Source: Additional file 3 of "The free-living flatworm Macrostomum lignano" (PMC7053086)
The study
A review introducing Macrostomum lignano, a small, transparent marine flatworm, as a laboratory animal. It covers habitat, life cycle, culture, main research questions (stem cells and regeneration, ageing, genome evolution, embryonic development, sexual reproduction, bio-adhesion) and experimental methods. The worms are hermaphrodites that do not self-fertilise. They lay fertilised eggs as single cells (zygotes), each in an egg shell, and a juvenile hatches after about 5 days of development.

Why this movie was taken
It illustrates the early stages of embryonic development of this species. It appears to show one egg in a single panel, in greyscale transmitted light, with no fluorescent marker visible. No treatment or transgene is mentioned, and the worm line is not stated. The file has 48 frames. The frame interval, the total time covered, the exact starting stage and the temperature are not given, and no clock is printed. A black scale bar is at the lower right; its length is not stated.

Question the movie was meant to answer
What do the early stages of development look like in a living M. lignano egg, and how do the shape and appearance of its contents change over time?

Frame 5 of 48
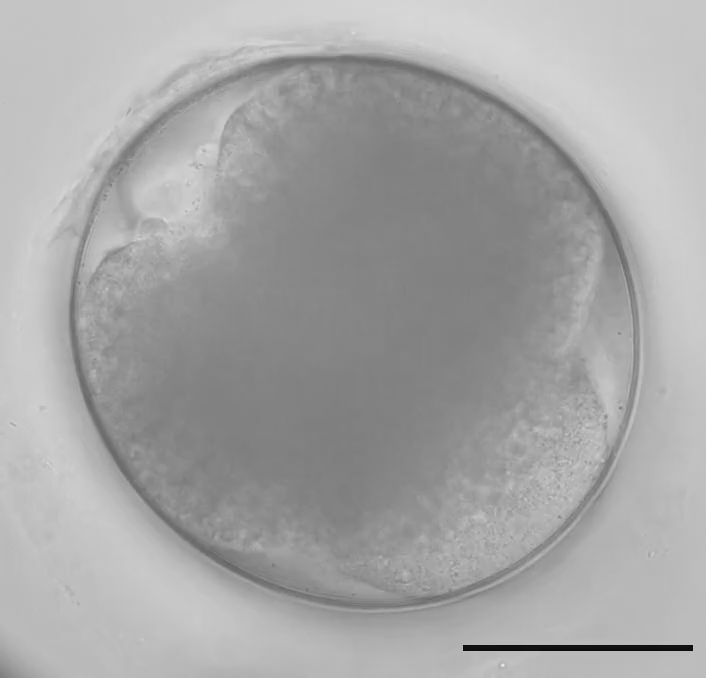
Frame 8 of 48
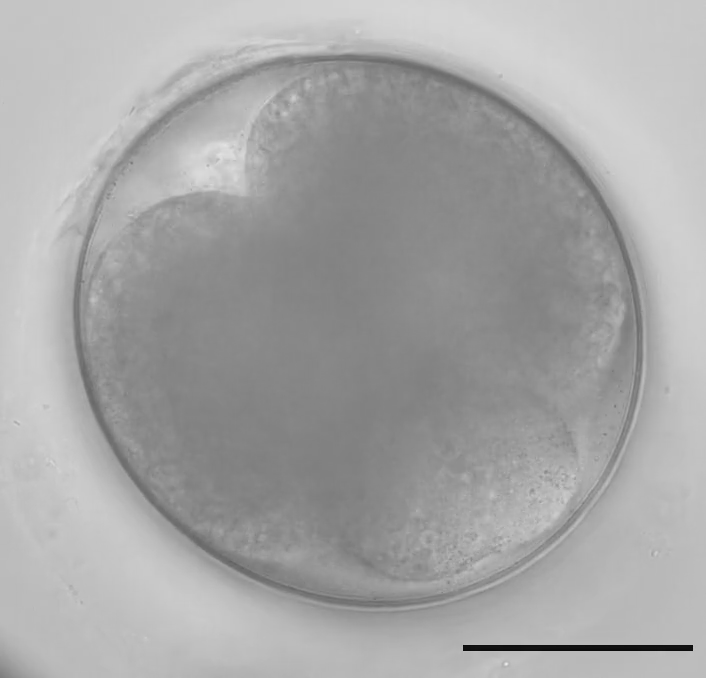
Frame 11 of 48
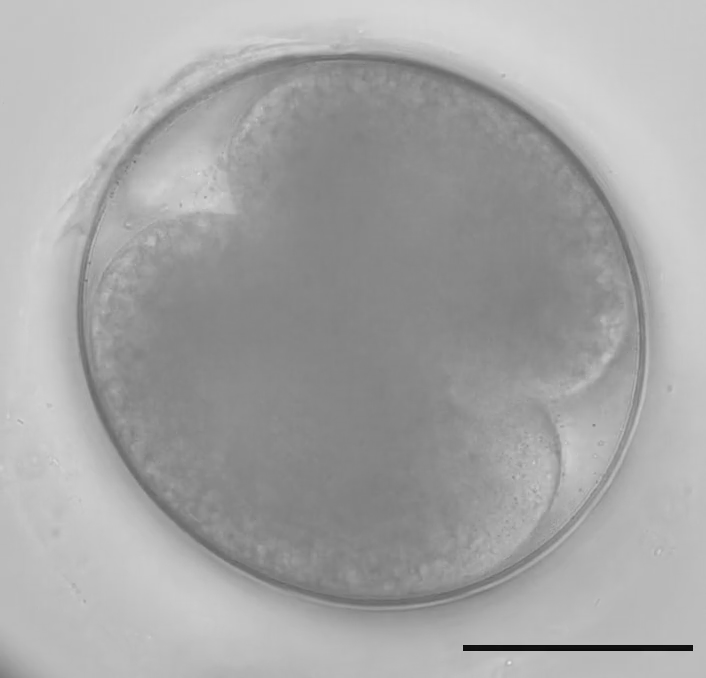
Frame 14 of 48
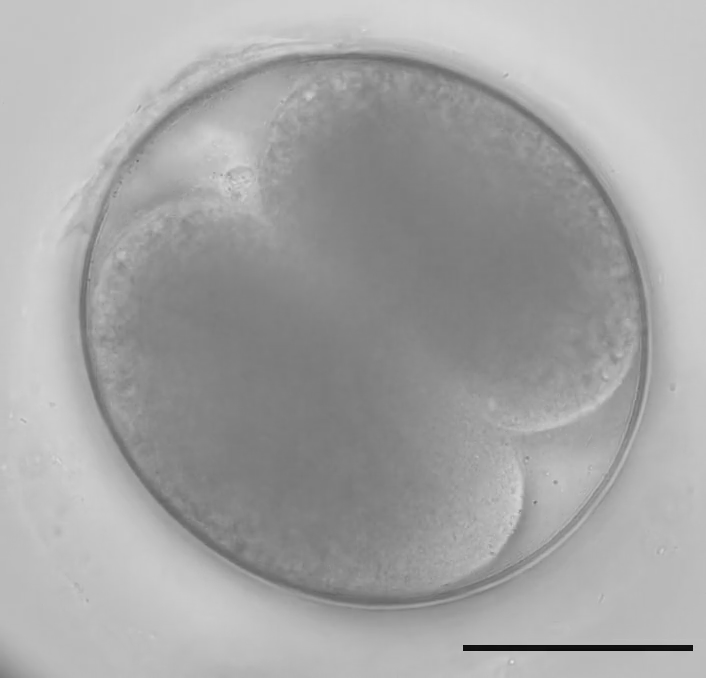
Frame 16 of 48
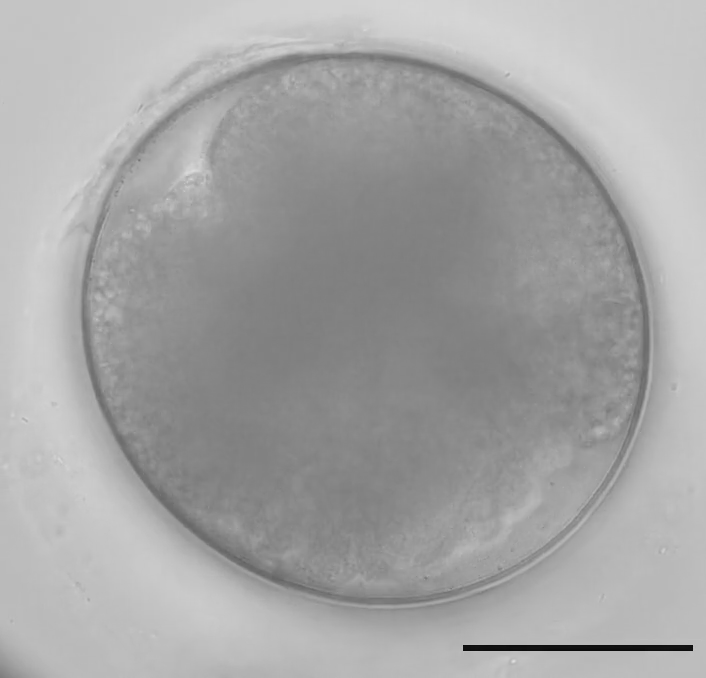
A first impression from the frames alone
A finely granular, coarse-yolk-poor lobe is constricted and then becomes part of one blastomere. Seen: a large lobe with finer texture is set off by two constrictions at frames 5-8, loses the boundary on one side by frame 9, and leaves a finely granular cap on one cell through frame 14. Known: some molluscs and annelids use polar lobes to give one daughter special cytoplasm, and Macrostomum eggs form large protuberances. Inference: the persistence of the texture in one daughter suggests unequal inheritance of cytoplasm, more than a bleb that simply flattens. A cell passing through the focal plane is still possible.

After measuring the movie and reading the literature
Flatworm egg pinches a lobe into one cell
In the one flatworm egg filmed, a pale, fine-grained bulge pinches out opposite the first cleavage furrow and then merges with only one of the two daughter cells, much like the polar lobe of some snails and worms, though whether it affects cell fate was not tested.

This rests on one egg, one first cleavage and one focal plane. Nothing about fate, mechanism or consistency between eggs could be tested, and no second lobe was seen at second cleavage.

In that egg something striking happens. The cell is round in frames 1-4. In frame 5 a furrow indents it at upper left, and a broad, pale, fine-grained lobe bulges at lower right, about 177 degrees away. Small granular bodies resembling polar bodies sit in the furrow, so the lobe is probably vegetal; this is inference.

In frames 5-8 two notches bound the lobe and draw together, from about 100 to about 78 degrees of shell arc. Its projected area falls from 18% to 11% of the egg profile between frames 6 and 8 (hand outlines). Between frames 8 and 9 the lower notch vanishes and the lobe becomes continuous with the lower-left cell. The other notch deepens and becomes the boundary between the two cells. That is the shape sequence of a polar lobe.

The cytoplasm keeps its look after joining. At 15-45 pixels below the surface the fine-to-coarse texture ratio is 0.74-1.28 in the cap and 0.32-0.44 in the sister cell's face, in 6 of 6 frames (9-14). With the hand-drawn surfaces jittered 40 times, the two never overlap in 18 frame-by-depth comparisons. The sister face shows coarse globules sharply in the same frames, which argues against a focus change. Against this, the contrast is smaller just under the surface, and one other face matches the lobe there in frame 10. No prelocalised patch could be proved in the zygote. The receiving cell is 1.29 times larger, but only in projection and in one frame.

So the observation is confirmed. Unequal inheritance of visibly different cytoplasm at the two-cell stage is well supported for this egg; its developmental meaning is not.

The source review mentions only modified spiral cleavage, and none of its five figures shows a cleavage stage. The nearest opened paper, PMC3379954, records large protuberances in Macrostomum, including during cleavage, and a usually larger CD cell, but does not connect them. PMC6588950 mentions vegetal lobe-like structures in two polyclads, and Ilyanassa has a proven polar lobe. The primary Macrostomum lineage papers were not available and may already describe this. I call it a new case of a known kind. Three-dimensional imaging of many first cleavages, asking whether the lobe always joins the larger cell, would decide.

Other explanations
1) Ordinary blebbing / cortical contraction in a yolky cell, resorbed without developmental meaning (about 0.2 as the full account). For: large protuberances are recorded in Macrostomum oocytes and during cleavage, mitosis-linked blebbing occurs in polyclads, and no second lobe was seen. Against: one large lobe about 177 deg from the furrow, and cytoplasm that stays distinct for six frames after resorption. Blebbing could still be the mechanical basis.
2) Focus change or embryo rotation (about 0.05). For: single plane, f4 to f5 is the largest jump. Against: gradual sequence f5-14; the sister face keeps coarse yolk resolved in the same frames, 18 of 18 comparisons.
3) A separate cell or large polar body (under 0.03). Against: its boundary is lost by f9, two cells in f12-14, polar-body-like granules on the other side.
4) Off-centre spindle as the cause of the size difference, lobe incidental (about 0.15, compatible with the main account). Spindle not visible; not excluded.
5) Abnormal egg (about 0.07). Against: it goes on to four-cell and later stages. With n = 1 this cannot be closed.

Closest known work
Nearest opened: PMC3379954, review of flatworm embryology. Same: in Macrostomum, large cytoplasmic protuberances ('blebbing'), mainly in the undivided oocyte but also during cleavage; three polar bodies at the animal pole; CD usually slightly larger than AB. Left as new: a single lobe opposite the furrow, pinched and taken up by one cell with distinct cytoplasm, seen in one egg.
PMC6588950 (opened), polyclad Maritigrella: summarises 'vegetal lobe like structures' in Pseudostylochus intermedius and Pseudoceros japonicus, so lobe-like structures in flatworms are not new; the passages read do not describe one for Macrostomum.
PMC10730015 (opened), snail Ilyanassa: a transient polar lobe carries vegetal material to one daughter at each of the first two cleavages. Differs: mollusc, proven function, lobe at both cleavages.
PMC5730564 (matched passages only) and PMC6371448 (no match): M. lignano eggs, no lobe found.
Not opened, because not found in the open collection: Willems 2009 (M. lignano cell lineage), the M. lignano histological study, Seilern-Aspang, Papi 1953, Bogomolow 1949. Any may already describe this lobe.

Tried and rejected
Fine-grained patch in the zygote: ambiguous, two low regions. Second lobe at second cleavage: only a ruffled pale margin. Similar lobes later: none clear. The first texture patches were not depth-matched; repeated along hand-drawn surfaces, then for six frames, three depths and 40 random shifts of the surfaces: effect held in 18 of 18, weaker near the surface, with one other face equal to the lobe at f10. Focus change, separate cell and splice judged unlikely. Ten searches of open titles and abstracts found no polar lobe in Macrostomum.

